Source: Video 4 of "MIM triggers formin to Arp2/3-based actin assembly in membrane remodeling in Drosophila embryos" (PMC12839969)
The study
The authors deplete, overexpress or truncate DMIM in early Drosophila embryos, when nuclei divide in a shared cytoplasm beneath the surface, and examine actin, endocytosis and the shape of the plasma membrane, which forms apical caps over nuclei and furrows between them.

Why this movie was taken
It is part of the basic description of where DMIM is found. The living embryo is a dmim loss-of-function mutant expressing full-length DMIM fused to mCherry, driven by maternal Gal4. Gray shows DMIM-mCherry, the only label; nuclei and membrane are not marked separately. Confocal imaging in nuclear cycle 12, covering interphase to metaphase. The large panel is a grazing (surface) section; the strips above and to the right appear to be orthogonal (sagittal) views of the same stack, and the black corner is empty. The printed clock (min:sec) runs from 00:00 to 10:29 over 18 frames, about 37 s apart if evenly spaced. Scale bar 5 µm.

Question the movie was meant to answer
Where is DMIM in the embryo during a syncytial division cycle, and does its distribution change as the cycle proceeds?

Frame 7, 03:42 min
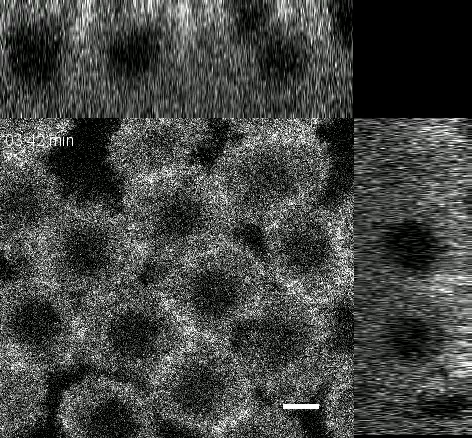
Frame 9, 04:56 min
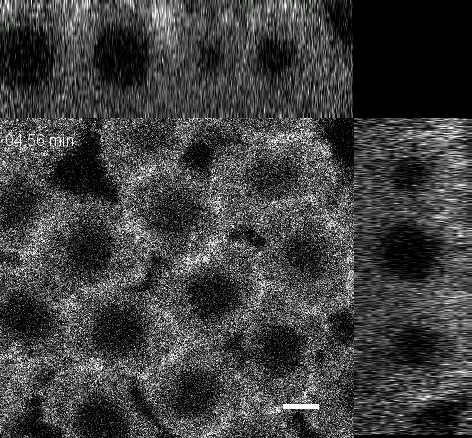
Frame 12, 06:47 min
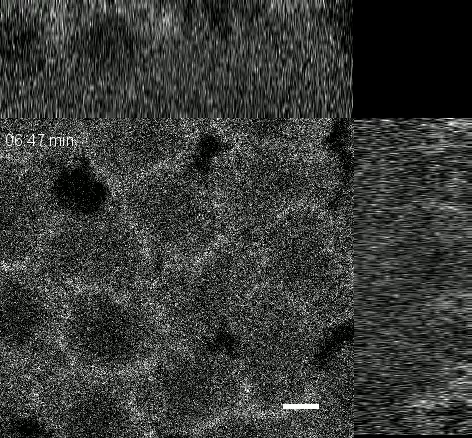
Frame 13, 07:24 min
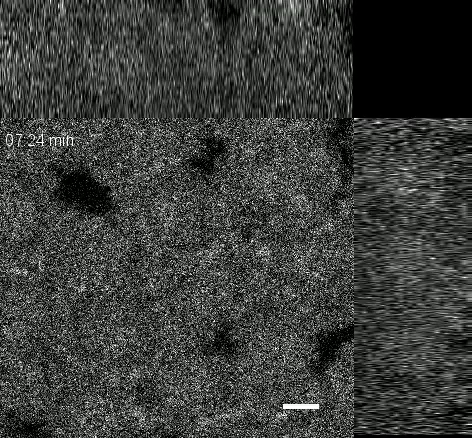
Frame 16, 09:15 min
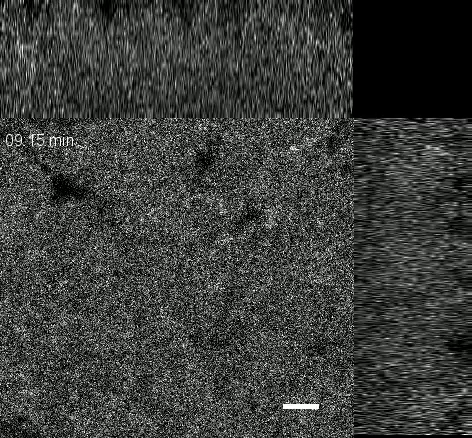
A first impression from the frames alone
DMIM border bands outlast nuclear opening by one time point, then vanish while furrows should still be present. Seen: broad DMIM bands between units are clear at 06:10 and still traceable at 06:47, when the nuclei are part-filled. They are almost gone at 07:24, when the nuclei are full. Known: syncytial furrows deepen toward metaphase, and in the companion movie tGPH stays on furrows after DMIM leaves. Inference: a cell-cycle signal may release DMIM from curved membrane or actin shortly after nuclear pores open, instead of DMIM leaving because its membrane disappears. An I-BAR protein leaving furrows as they deepen is not what a simple role in furrow extension predicts. The loss of nuclear exclusion also lowers contrast, so the bands may fade partly because their dark surroundings fill in.

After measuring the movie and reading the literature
DMIM leaves furrows soon after nuclei open
In fly embryos the membrane-curving protein DMIM is still on the furrows when nuclei first become leaky and fades from them over the next one to two minutes, while the furrow membrane (marked in one companion movie) stays; the source paper already reports essentially this.

DMIM lies in bands along borders between syncytial units. The first reader saw these bands survive the frame in which nuclei lose their dark, DMIM-free interior and disappear one frame later.

The core is right, the wording too sharp. In the main movie, mean border signal was 1.22 times nearby cytoplasm both before opening (06:10) and while nuclei were part-filled (06:47), then 1.09 at 07:24 and 1.05 by 08:38. Counted singly, 11 of 18 borders stood above random lines at 06:47 and 3 of 18 at 07:24. When borders were allowed to move, the counts were 7 and 5. So the average drop is visible, but single borders are noisy. Weakening also started one frame before opening.

Video 3 carries most of the weight, because tGPH marks membrane in the same embryo. Twelve of 13 units kept DMIM on the border while nuclei were part-filled, 11 of 13 one frame later, 6 of 13 two frames later, then 4 and 2. The fade therefore takes about one to two minutes, longer than 'one time point'. Meanwhile tGPH on those borders rose from 2.67 to 3.38. In that embryo the membrane does not leave, and filling of nuclei does not explain the loss. Video 9 also loses its bands, but nuclei fill between two frames, so the lag is untestable. The lag was thus seen in 2 of 3 full-length movies and could not be tested in the third.

My border-tracking method failed a positive control: it loses I-BAR bands that are plainly visible. A position-free measure keeps them through opening. I therefore do not rely on late counts from single-colour movies.

What is seen: release from membrane that persists. What is untested: why. A direct cell-cycle signal on DMIM and dismantling of its partners (active Rac, branched actin, endocytic sites) predict the same pictures. Neighbouring nuclei at different stages of filling gave no significant relation to band strength. The construct lacking only WH2 also weakens, so WH2 may not be the whole answer.

The source paper already reports that DMIM is depleted while tGPH increases, plots it (Fig. 3J), shows both labels (Fig. S1I), shows furrows lengthening in DMIM-mCherry embryos (Fig. 2E), and says DMIM is on the membrane 'only till prometaphase'. It compares this with dynamin and clathrin leaving furrows in metaphase, published in 2015. Leaving deepening furrows is not a contradiction in the authors' model. Only a coarsely sampled timing detail remains, so I score it low.

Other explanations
1) Nuclear filling lowers contrast, no release (~0.05). For: matched 17% fall of border and cytoplasm at f11-12. Against: later border-only fall, and the Video 3 ring against extranuclear cytoplasm. 2) Furrow membrane leaves the section (~0.03). Against: tGPH stays and rises in Video 3; not testable in the main movie, which has no membrane marker. 3) Bleaching or focus (~0.03). Against: cytosolic signal is kept and the loss repeats. 4) Binding partners (active Rac, branched actin, endocytic sites) are dismantled and DMIM follows, with no direct modification (~0.4): fits Rac1-dependent recruitment and metaphase loss of dynamin/clathrin; untested here. 5) Measuring at stale border positions: a real flaw. In the I-BAR control, bands visible by eye throughout fall to 1/14 by f16 at fixed positions and 1/14 by f15 with ±7 px search. Hence late per-border counts in Videos 4, 6 and 9 cannot stand alone. In the first frame after opening the moving-ridge I-BAR mean barely changes (1.59 to 1.52).

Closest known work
PMC12839969 (source, opened): same protein, same loss, same membrane persistence, 'till prometaphase'. PMC4359736 (Rikhy 2015, opened at passages): dynamin-GFP and clathrin light chain are on syncytial furrows in interphase/prophase and depleted in metaphase as furrows deepen; same lab and pattern, different proteins, staged rather than timed to nuclear opening. Abstract only: PMC5783611 (Miranda displaced from neuroblast membrane by aPKC before envelope breakdown; different tissue and timing) and PMC3924242 (mitotic shutdown of clathrin endocytosis in mammalian cells). Left as new: only the sub-stage detail that bands are present during partial filling and fade over the next one to two frames.

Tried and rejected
Fixed-position profiles and the ±7 px moving-ridge version as sole evidence (both lose the visible I-BAR bands in later frames). Per-border counts before opening (null inflated by dark nuclei). Between-unit correlation of fill with band strength for sub-frame timing: non-significant in the main movie, Videos 3, 6 and 9; rho 0.87 in Video 7 discarded because border positions were unreliable. Tenth-percentile nuclear signal (replaced by per-nucleus values). Searches for mitotic release of MTSS1 or other I-BAR proteins gave no direct match.

